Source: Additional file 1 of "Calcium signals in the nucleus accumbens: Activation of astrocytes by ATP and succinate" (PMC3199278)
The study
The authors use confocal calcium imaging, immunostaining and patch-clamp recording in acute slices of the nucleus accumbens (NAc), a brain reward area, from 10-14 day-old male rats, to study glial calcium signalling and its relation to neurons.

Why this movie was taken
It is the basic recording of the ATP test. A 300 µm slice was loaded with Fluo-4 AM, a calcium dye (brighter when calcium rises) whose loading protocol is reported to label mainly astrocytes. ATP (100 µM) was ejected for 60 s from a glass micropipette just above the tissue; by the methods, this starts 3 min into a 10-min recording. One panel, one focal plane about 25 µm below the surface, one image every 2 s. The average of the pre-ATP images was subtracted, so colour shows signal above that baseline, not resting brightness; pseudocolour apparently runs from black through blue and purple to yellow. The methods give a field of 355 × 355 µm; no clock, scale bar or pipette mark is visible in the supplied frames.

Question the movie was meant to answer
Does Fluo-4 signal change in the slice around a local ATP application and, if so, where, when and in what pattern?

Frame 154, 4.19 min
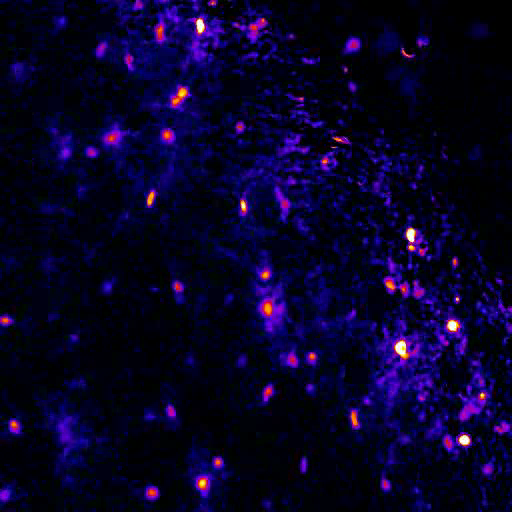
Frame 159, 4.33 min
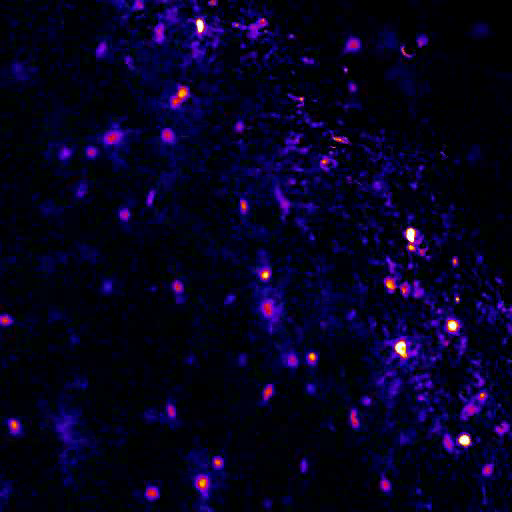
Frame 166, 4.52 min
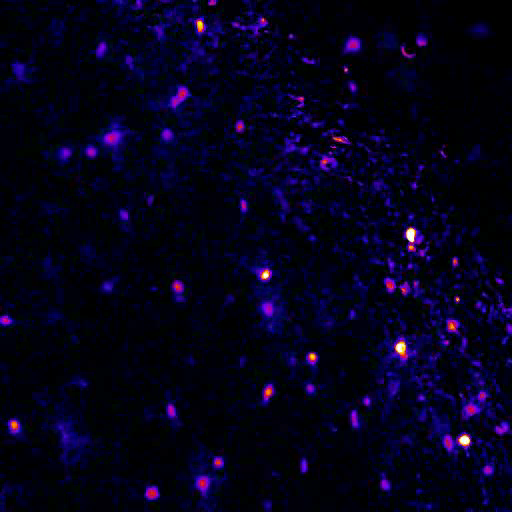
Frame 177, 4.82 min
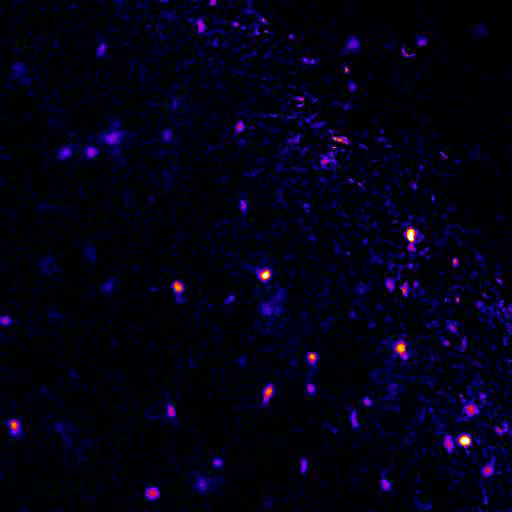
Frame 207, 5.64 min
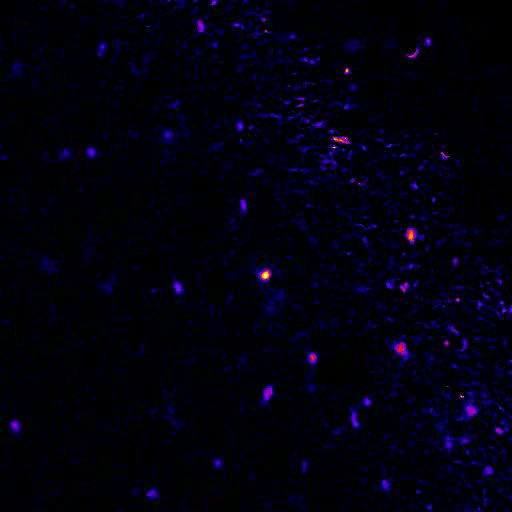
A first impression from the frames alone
Delayed second calcium elevation after the expected end of ATP, while haze and large neighbours collapse. Frames: the small central soma is near maximal at 2.88-3.01 min, clearly dimmer at about 3.3-4.3 min, then climbs to near maximal by 4.52 min and holds to about 6.0 min, while the larger neighbour about 23 µm away and the surrounding haze fade. Calling it 'persistently bright', as the notes did, hides these two phases. The soma about 60 µm away also dims and then strengthens near 4.7-4.85 min. Other compact somata look modestly brighter at 4.5-4.8 than at 3.7 min. Uniform bleaching or focus loss cannot produce this opposite change. Inference: it may be an off-response, through receptors recovering from desensitisation, ATP breakdown products (ADP, adenosine) acting on other receptors, store-operated entry, or drive from recovering neurons.

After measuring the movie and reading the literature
A few glial cells rebrighten as ATP ends
In one recording, one small cell clearly and a few others weakly (5 of 101 spots) brightened again around when a one-minute ATP pulse should end while 65 faded, but similar second rises were just as frequent during the pulse, so a special response to ATP removal is not shown.

What cannot be tested comes first: the movie has no ATP marker, one pulse length, no blockers and no companion movie, so the cause of the second rise is untested.

What is seen is real but rare. Five of 101 responding spots brighten by at least 10 units across the estimated end of ATP; 65 fade. Leaving out surround subtraction gives 5 up and 68 down of 103. One cell is clear: its signal goes 243, 138, 215, with scatter of 2-4 units within the trough and second plateau, while the hazy cell beside it collapses and its own position and width hold steady. A second soma is weaker (211, 99, 139) and a third marginal (218, 104, 118). Raw colour brightness shows the same dip in the central cell, so the colour table is not the cause.

The clock had to be corrected. The file has about 226-229 unique images, not 300, with possible cuts at frames 246/247 and 288/289, none near the second rise. Counting 2 s per image puts 60 s after first response at frame 154, just as the central cell starts to climb. So the rise is close to the likely end of ATP.

Does that make it an off-response? The population does not show it. Thirty-nine secondary rises occur in 33 of 101 spots, 23 of them before 60 s. Per active spot they are as frequent at 24-40 s (0.134) and 40-56 s (0.146) as at 56-72 s (0.147). The 60-72 s window has 8 events against 5.55 expected (P=0.18), and other settings give P=0.18-0.28. That small excess is always in the off-response direction, and the rate halves after 72 s, so a response in a few cells remains possible.

The paper, all seven figures opened, shows repetitive transients after short ATP and argues that the long response is many merged transients. Figure 6A has some small glial peaks near the end of the ATP bar. Figure 7A shows the central cell visible 110 s after two successive puffs, but not a dip. None of the text read names a second rise. The nearest outside paper opened, PMC5660282, reports multi-peak and plateau astrocyte responses to brief focal ATP in cortex; only the timing near the end of a long pulse is left as new.

Verdict: the observation stands for one clear cell and a few weak ones; ordinary heterogeneous oscillation is the most likely reading, and an off-response is neither shown nor excluded. Changing the puff length would decide it.

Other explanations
1. True off-response, including recovery from desensitisation or ADP/adenosine action, about 15%: for, 5 of 101 ROIs net rise across the estimated offset and a small excess at 60-72 s (8 vs 5.55); against, not significant (P=0.18-0.28), as frequent during ATP, offset unmarked. Adenosine and ADP raise calcium in young olfactory bulb astrocytes, but nothing tests that here.
2. Store-operated entry: a possible mechanism of the favoured plateau reading; blocking it removes plateaus in the model of PMC5660282. Untested here.
3. Drive from neurons, about 3%: in the paper TTX did not reduce responding-cell number and recorded neurons did not change with ATP or washout; the late phase was not scored.
4. Focus, drift, bleaching, splice, colour-table or surround-subtraction artefact, about 5% for the central soma: stable centroid and width, opposite neighbours, no cut-like jump, raw colour and unsubtracted counts agree. Out-of-plane movement of one cell cannot be fully excluded.
5. Non-astrocyte identity of the compact cell: untested, compatible with any of the above.

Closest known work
Nearest opened: PMC5660282 (passages read): focal ATP in mouse cortical slices gives single-peak, multi-peak, plateau and long-lasting astrocyte responses, varying between cells. Same: ATP, astrocytes in slices, second peaks or plateaus. Differs: brief pulses, cortex, no 60 s offset. PMC3199278 (source, opened): same field and stimulus, repetitive transients and store dependence; no second rise described. PMC13522448 (passages read): ADP and adenosine evoke calcium rises in olfactory bulb astrocytes; no off-response. Left as new: only the timing of one clear and a few weak re-elevations near the estimated end of a long puff in accumbens. Search was limited to 9 queries and open papers.

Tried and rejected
Focus/drift; colour-table error (R+G+B agrees); duplicate frames removed and cuts mapped; surround-subtraction artefact (counts unchanged without it); ROI crowding (20 px separation). Onset-locking: correlation of half-rise with onset 0.12, with distance from an assumed right-hand source -0.07. Offset-locking: first test against a uniform spread gave 10 vs 8.0 at 56-72 s; replaced by the activity-weighted test, 8 vs 5.55 at 60-72 s, P=0.18. These tests have low power and do not refute an off-response in a few cells.

